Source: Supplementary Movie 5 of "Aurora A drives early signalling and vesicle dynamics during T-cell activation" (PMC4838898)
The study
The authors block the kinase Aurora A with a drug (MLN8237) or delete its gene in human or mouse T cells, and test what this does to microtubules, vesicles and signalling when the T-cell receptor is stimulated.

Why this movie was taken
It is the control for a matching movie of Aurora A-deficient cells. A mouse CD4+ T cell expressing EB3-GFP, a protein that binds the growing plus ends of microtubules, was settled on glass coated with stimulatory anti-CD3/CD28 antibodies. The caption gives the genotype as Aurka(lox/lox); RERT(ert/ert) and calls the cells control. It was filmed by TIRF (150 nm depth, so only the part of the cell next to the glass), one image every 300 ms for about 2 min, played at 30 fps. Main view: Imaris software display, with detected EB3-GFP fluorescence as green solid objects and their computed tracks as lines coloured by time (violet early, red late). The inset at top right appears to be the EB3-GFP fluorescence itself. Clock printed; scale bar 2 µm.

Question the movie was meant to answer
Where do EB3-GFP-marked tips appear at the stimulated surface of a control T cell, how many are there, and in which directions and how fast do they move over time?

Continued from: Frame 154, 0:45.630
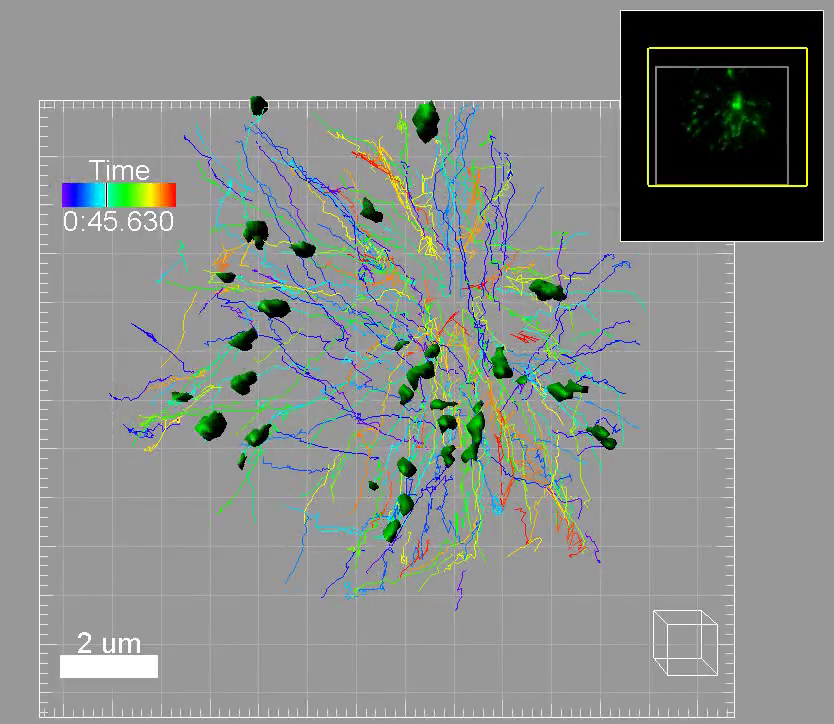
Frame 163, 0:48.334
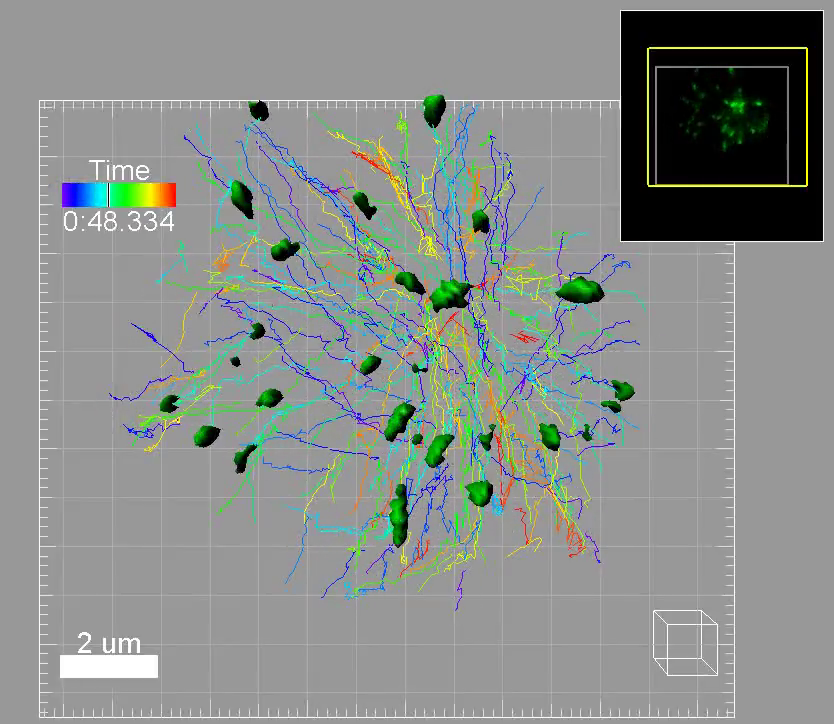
The array keeps sending plus ends outward as its centre changes. From about 0:47.7 a large object covers the bright EB3-GFP focus, which went uncounted before, and a smaller one beside it has persisted since 0:46.5 almost without moving. Several ends may be crowded at the probable centrosome, but the raw focus does not look clearly brighter, so this could be a detection change rather than a new burst of growth.

Ends from the earlier central bout are dispersing. One advances at about 0.3 µm/s and another, toward the opposite flank, at nearly 0.5 µm/s, while three objects in file merge into one about 1.2 µm long. The count falls from about 30 to 27, partly through such merging.

At the margins, one end vanishes and another shrinks as it nears the boundary, fitting EB3 loss or exit from the TIRF layer. The large converged object still creeps outward at only 0.1 µm/s, whereas another grows steadily at 0.25 µm/s.

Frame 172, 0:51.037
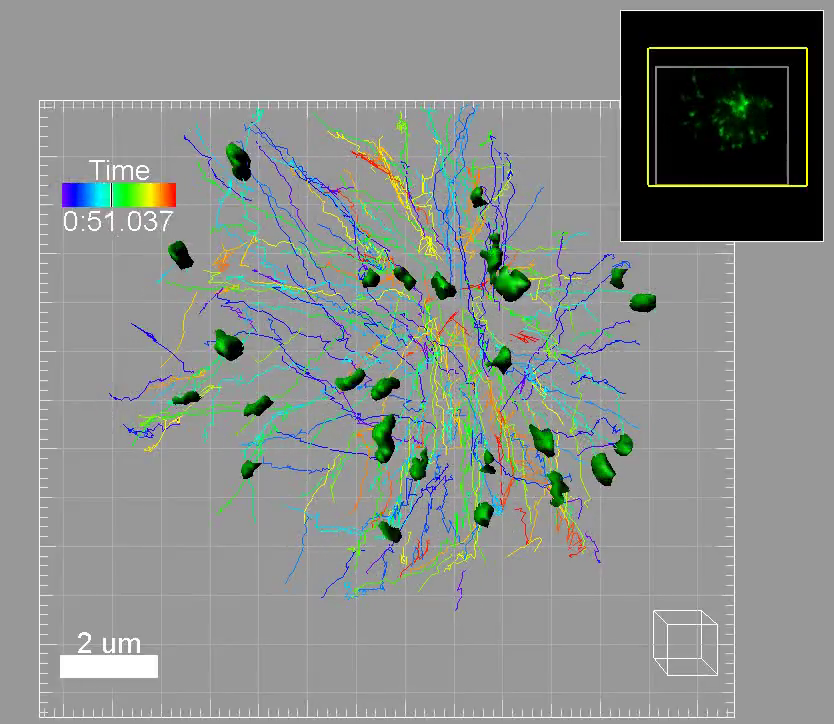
Two crowded EB3-GFP objects come apart, showing how growth spreads from shared sites. The large object at one flank elongates around 0:50.1, then separates, and its outer part lies about 0.9 µm farther out than the whole object did at 0:49.5. This supports the earlier suggestion that several tips had converged there, though splitting makes their speeds unreliable.

At the centre, the large object over the bright focus shrinks and leaves a file of three leading outward. Its raw signal persists uncovered, so that object was largely a detection effect. At 0:51.0 another large object appears abruptly on the focus's other side, too suddenly to have grown there; ends probably entered the TIRF layer or crossed threshold.

Elsewhere outgrowth continues at about 0.2–0.3 µm/s, including a new end beside the centre. Two ends that vanish sit at the limit of the analysed field, so they may simply have left it. The count dips to about 23, then recovers to 26.

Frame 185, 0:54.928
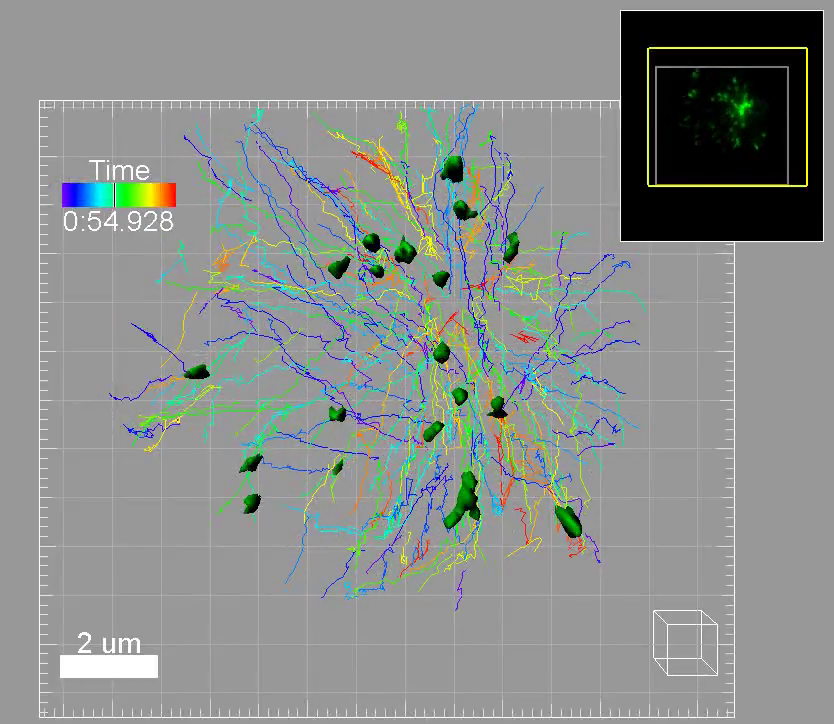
The array sheds its outer growing ends and starts refilling from the middle: detected objects fall from about 25 to 15 near 0:54, then return to 19. Within about 2 s, the ends along one flank almost all vanish. The raw EB3-GFP there also looks sparser, consistent with several microtubules stopping growth or leaving the TIRF layer, yet a bright patch at that margin persists uncounted, so part of the loss is only detection. The large object that appeared abruptly beside the focus is gone by 0:51.6, so it was probably a threshold effect rather than a lasting group of tips.

Near the centre, four ends now move away from the bright focus on neighbouring paths, three of them followable at about 0.25 µm/s, probably renewed centrosomal outgrowth. On the opposite side, a small cluster separates into several objects from about 0:53.7.

Farther out, a follower at about 0.3 µm/s gains on a leader that first crept at 0.13 µm/s, then doubled its speed. On another path, several objects merge into one about 1.2 µm long, again consistent with tips sharing a corridor.

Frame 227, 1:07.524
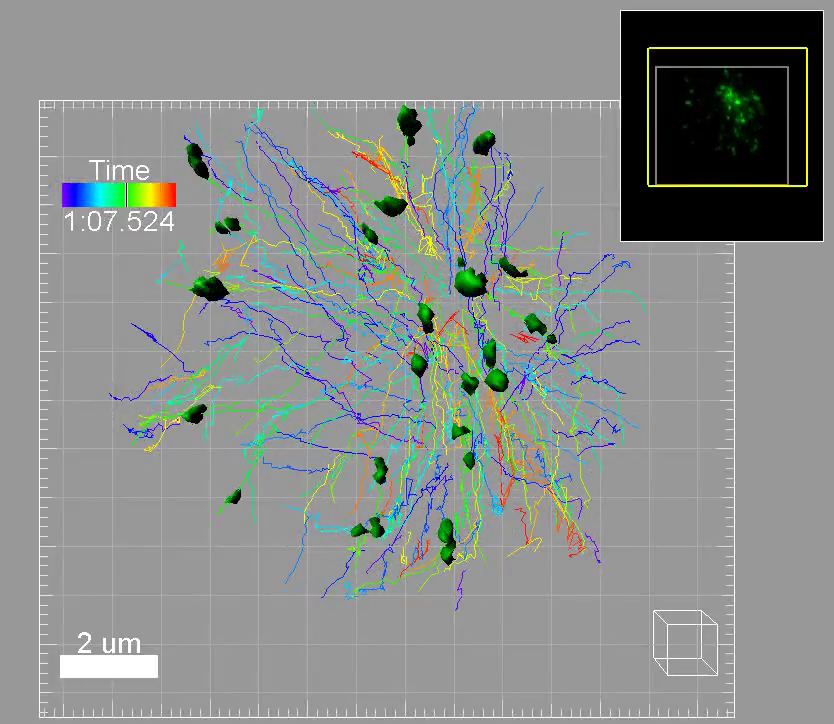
The hub of the array is on the move again. The bright EB3-GFP focus, which had lingered from about 0:42 to 0:57, travels a further 1.3 µm or so and now lies about 3.7 µm from its first position, on the far side of the contact. Ends still grow away from it, so the radial array is carried with it, probably as the centrosome slides.

Detected objects first rise to about 23 at 0:56, decline to 16–19, touch 13 briefly near 1:02, then climb to about 25. On one flank, a group of ends grows outward together at roughly 0.3 µm/s, then most drop out by 1:01. Several microtubules probably stopped growing or tilted from the glass, though dim comets may simply have crossed threshold; one bright raw streak at another margin is never counted.

A large object stays almost still from 0:57 to 1:01, then gives way to several smaller ones. It lies beside the focus and is left about 1.5 µm behind as the focus departs, so it was probably a crowded set of tips rather than the centrosome itself.

On another side, a leading end, if one tip throughout, covers about 2.7 µm in 6.3 s, at roughly 0.5 µm/s, then 0.26 µm/s near the margin, and is gone by 1:07.5. Its follower makes about 0.4 µm/s. This again fits growth failing at the cell boundary.

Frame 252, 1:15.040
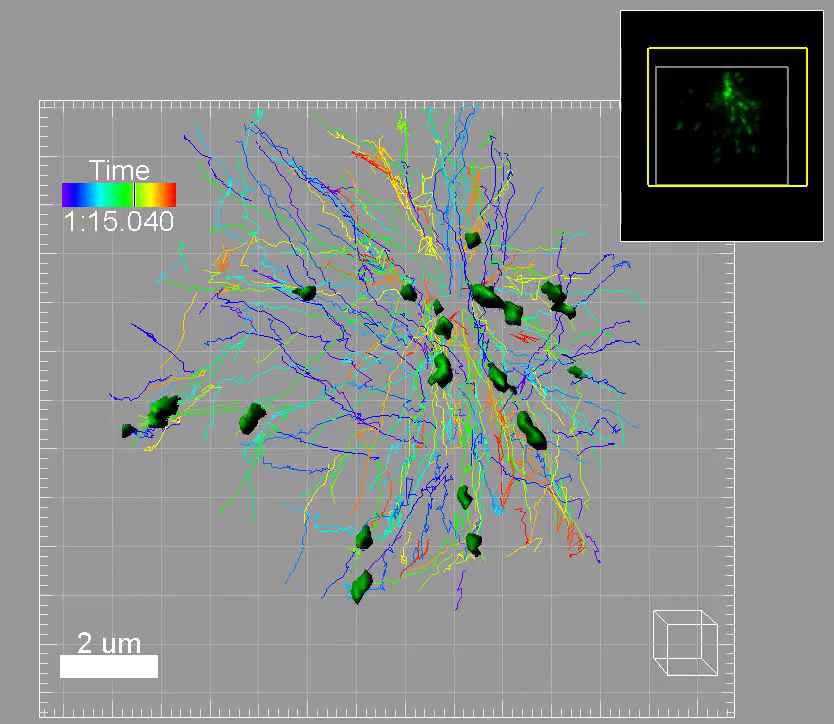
The bright EB3-GFP focus slows to a halt about 4 µm from its first position, some 2.5 µm off the middle of the contact on the side opposite to where it began. Raw comets still fan from it, mainly toward the larger part of the contact, so the radial array probably now works from an eccentric centrosome.

The array meanwhile loses most of its outer growing ends on two adjoining flanks without refilling them, and detected objects drift from about 24 to 18. One end there covers about 1.0 µm in 2.4 s (0.4 µm/s) before vanishing by 1:11.1. A fresh group then advances at about 0.3 µm/s along one of these flanks, but most of it is lost midway out by 1:15.0. Growth may therefore stop well short of the margin, though tilting out of the TIRF layer would also remove the comet.

On another side a corridor is reused. A leader runs about 1.1 µm to the edge in 3.6 s and disappears, while a follower on nearly the same path makes about 0.34 µm/s. A new end beside it, if one tip throughout, covers 1.6 µm in 6.3 s at a steady 0.25 µm/s. Elsewhere, a marginal end slows to a near halt and dwindles away, again fitting EB3 loss.

The focus stays largely uncovered, so the fall in count does not mean that central outgrowth has ceased.

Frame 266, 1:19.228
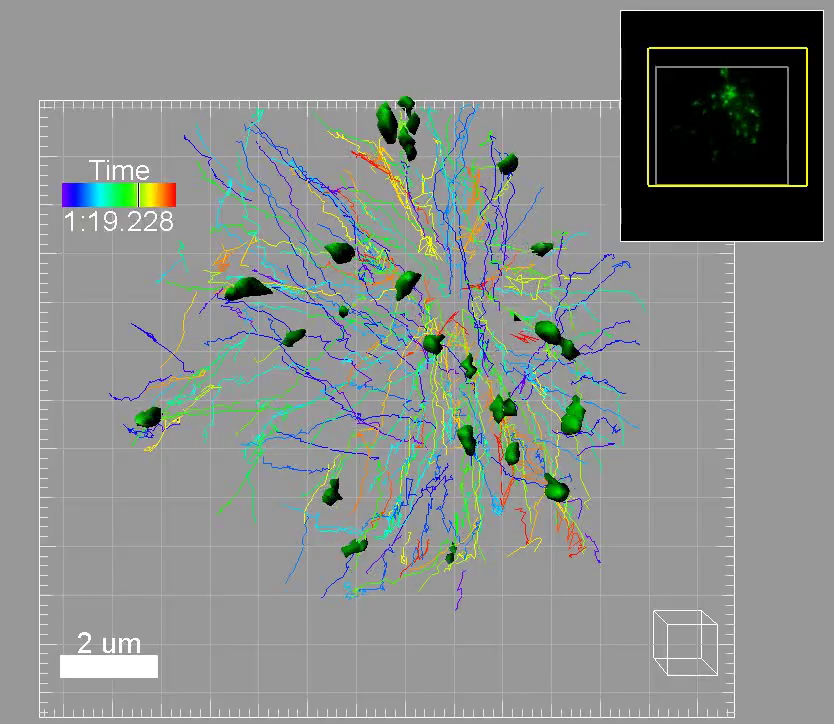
The array regains growing ends in sectors that were nearly bare, and detected objects rise from about 18 to 22 or 23, while the bright EB3-GFP focus rests near its farthest point from its start. The gain is not all new growth. The largest newcomer, a cluster at the limit of the analysed field beyond the focus, appears within 1.5 s, then breaks up while barely advancing. The raw EB3-GFP already showed a bright streak leading from the focus to this place at 1:15.0, so these tips probably crossed the detection threshold rather than starting to grow. Another object appears midway out and stays almost still for 2 s.

Sustained outgrowth continues on several sides: three followable ends cover about 1.1–1.5 µm in 4.2 s, a steady 0.27–0.37 µm/s, while a newly detected one makes 0.2 µm/s. Near one margin, three ends vanish within about 2.7 s. Well short of another, one end advances about 0.5 µm, stalls, dwindles and is gone by 1:18.6. Stalling before signal loss fits EB3 leaving a tip that stopped growing, and supports the idea that growth can fail before the boundary.

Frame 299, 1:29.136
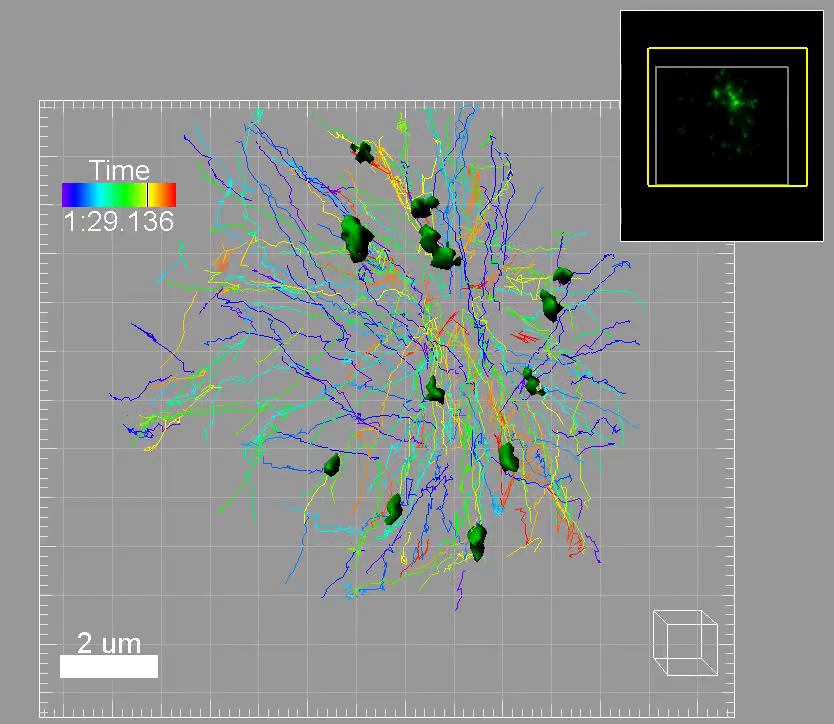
The array thins sharply while its hub reverses. The bright EB3-GFP focus comes back about 1 µm toward the middle of the contact and now lies roughly 2.9 µm from its first position, so its excursion was not a one-way drift; changing forces on the array, probably including dynein pulling on microtubules, could move a centrosome back and forth, but no motor is visible here.

Detected objects fall from about 22 to 12, mostly after 1:24, about as low as the brief minimum near 1:02. Outer flanks empty, and the raw EB3-GFP is sparser too. Ends followed for 3–5 s still make about 0.28–0.43 µm/s, so growing ends have become fewer without elongating more slowly. Growth probably stopped or left the TIRF layer faster than it was replaced; gradual bleaching could push dim comets below threshold.

At one margin, an end slows from about 0.35 to 0.15 µm/s, shrinks and vanishes by 1:25.8, again fitting EB3 loss as growth stalls. The cluster beyond the focus re-fuses, barely moves, and disappears by about 1:26.4.

By 1:29.1, a chain of three objects leads outward from the focus, probably new centrosomal outgrowth. Nearby, a merged group creeps at only 0.1 µm/s.

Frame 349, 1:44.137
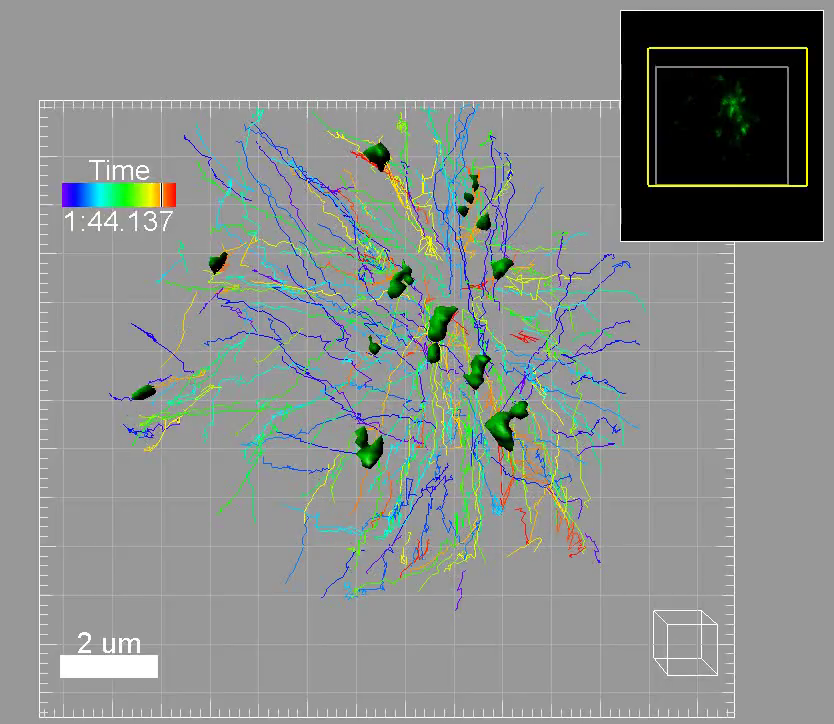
The contact keeps fewer growing plus ends than at any earlier stage, although new outgrowth repeatedly replaces losses. Detected objects rise to 17–18, fall to 10 at 1:34.2, recover to about 18 near 1:40, fall again to about 9 by 1:43 and are back at about 14. Less frequent growth would fit, but so would bleaching or microtubules leaving the TIRF layer. The bright EB3-GFP focus has nearly stopped moving, about 2.6 µm from its first position.

The creeping merged group was not permanently slow: it speeds up from 0.1 to 0.2–0.25 µm/s and vanishes by 1:41.7. Another end, if one tip throughout, advances about 1.6 µm in 7.5 s, slowing from 0.28 to 0.13 µm/s.

On one flank, several objects appear suddenly by 1:36.6. One seems to run about 1 µm obliquely along the margin at 0.4 µm/s, again suggesting a bent microtubule, while others hover near one spot. An end farther out grows outward at about 0.26 µm/s.

By 1:44.1, objects crowd the centre and begin fanning outward, probably renewed centrosomal outgrowth, while the opposite outer flank empties.

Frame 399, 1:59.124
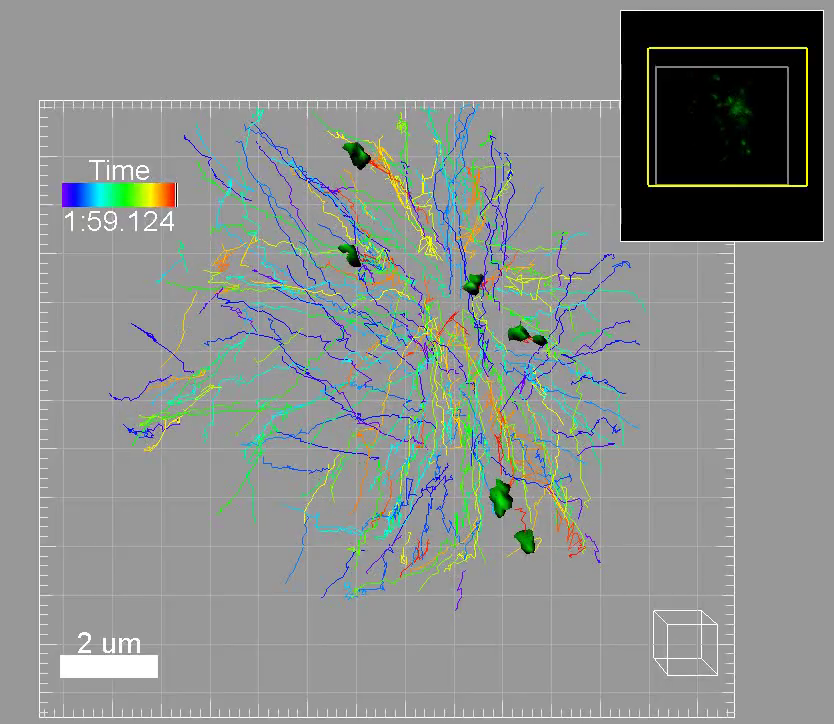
Outward growth persists to the end of the recording, but through very few detectable ends: objects fall from about 14 to 7 by 1:54, recover briefly to about 10–12, and end at 7. The raw EB3-GFP is dimmer too, with total signal in the contact less than a quarter of its starting value and declining from the first seconds, so bleaching probably adds to any real drop in growing ends.

On one flank, a crowded group advances about 2.2 µm in 5.1 s (0.43 µm/s), slows near the margin to roughly 0.17 µm/s, then shrinks and is gone by 1:59.1. This again fits EB3 loss as growth fails at the boundary. Later ends on neighbouring paths still make about 0.26–0.28 µm/s. On the opposite flank, an object creeps at only about 0.1 µm/s.

The central crowding at 1:44.1 vanished within 2.4 s, so the outgrowth inferred there was mostly not sustained. Another large central object appears by 1:51.6, shrinks as it shifts away from the bright focus, and is lost by 1:54.6; a further one appears there by 1:56.7. The focus itself shifts by about half a micrometre toward the middle of the contact and partly back.

Across two minutes, this control cell therefore shows mainly outward growth, commonly at 0.15–0.35 µm/s, from a hub that itself travels several micrometres.

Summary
Microtubules in this activated control T cell radiate from a bright EB3-GFP focus, probably the centrosomal region, and grow toward the edge of the contact. That hub is not fixed. It is still until about 0:12, then travels continuously across the contact, reaching about 2.7 µm from its first position by 0:42 and 4 µm by 1:15, and comes back to 2.1–2.9 µm after 1:29. The footprint of puncta does not shift with it. At every stage ends grow away from wherever the focus is. EB3-GFP reports only ends growing within the TIRF layer; many vanish near the margin, some after slowing, which fits EB3 loss as growth fails, although tilting away from the glass could look the same.

The array is patchy and renews in bouts that sweep one flank and then another. Detected objects held near 17–30 in the first minute, touched 13 near 1:02, recovered to about 25 by 1:07.5, then declined to 7 by 1:54. Late ends kept similar speeds, while the raw EB3-GFP had dimmed by more than three quarters, so bleaching probably exaggerates any loss of growth.

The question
The movie answers partly. Growing ends appear around the focus, midway out and sometimes near the margin, where entry into the TIRF layer is likelier than nucleation. Of the ends followed for more than 0.5 µm, about 95% move away from the focus, with only brief sideways or inward exceptions (0:31–0:36); measured from the starting position of the focus, only about two thirds would look outward, so direction must be judged against the moving hub. Typical speed is 0.23 µm/s, mostly 0.15–0.35, with short runs near 0.1 and 0.6 µm/s, and is the same early and late. Mean EB3 growth in U2OS cells, 13 µm/min, is similar (PMC3404095). Number is least certain: 6–32 objects are detected, but objects merge, the focus and some bright raw comets are mostly uncounted, and signal fades. One control cell cannot show what Aurora A does.

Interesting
1. The hub moves about 4 µm in 75 s, crossing the contact, then partly returns. The point where EB3 tracks converge moves with it, which argues against a different cluster brightening or stage drift. In the study's Jurkat control, tracks converge on one nearly stationary hub. Dynein at the synapse pulls on microtubules to reorient the centrosome (PMC6608937), so changing pulling forces could be responsible, but nothing here reports them. Confidence is high for the movement, moderate that it is the centrosome. Imaging EB3 with a centrin or pericentrin marker would test it.

2. Successive ends reuse nearly the same paths, sometimes at different speeds (0:29–0:45). They may follow bundled or existing microtubules. Confidence is moderate for shared paths, low for bundling. Labelled tubulin imaged with EB3 at higher resolution could distinguish these.

3. Ends often slow before losing signal near the margin (0:37.5, 1:25.8, 1:59), while some fail well inside it (1:18.6). Cortical resistance, actin flow or regulated catastrophe could contribute; in Jurkat T cells the kinesin KIF21B induces pausing and then catastrophe (PMC7817182). Confidence is moderate for slowing, low for cause. Imaging actin and tubulin together, using variable-depth TIRF and perturbing actin flow would separate these from tilting.

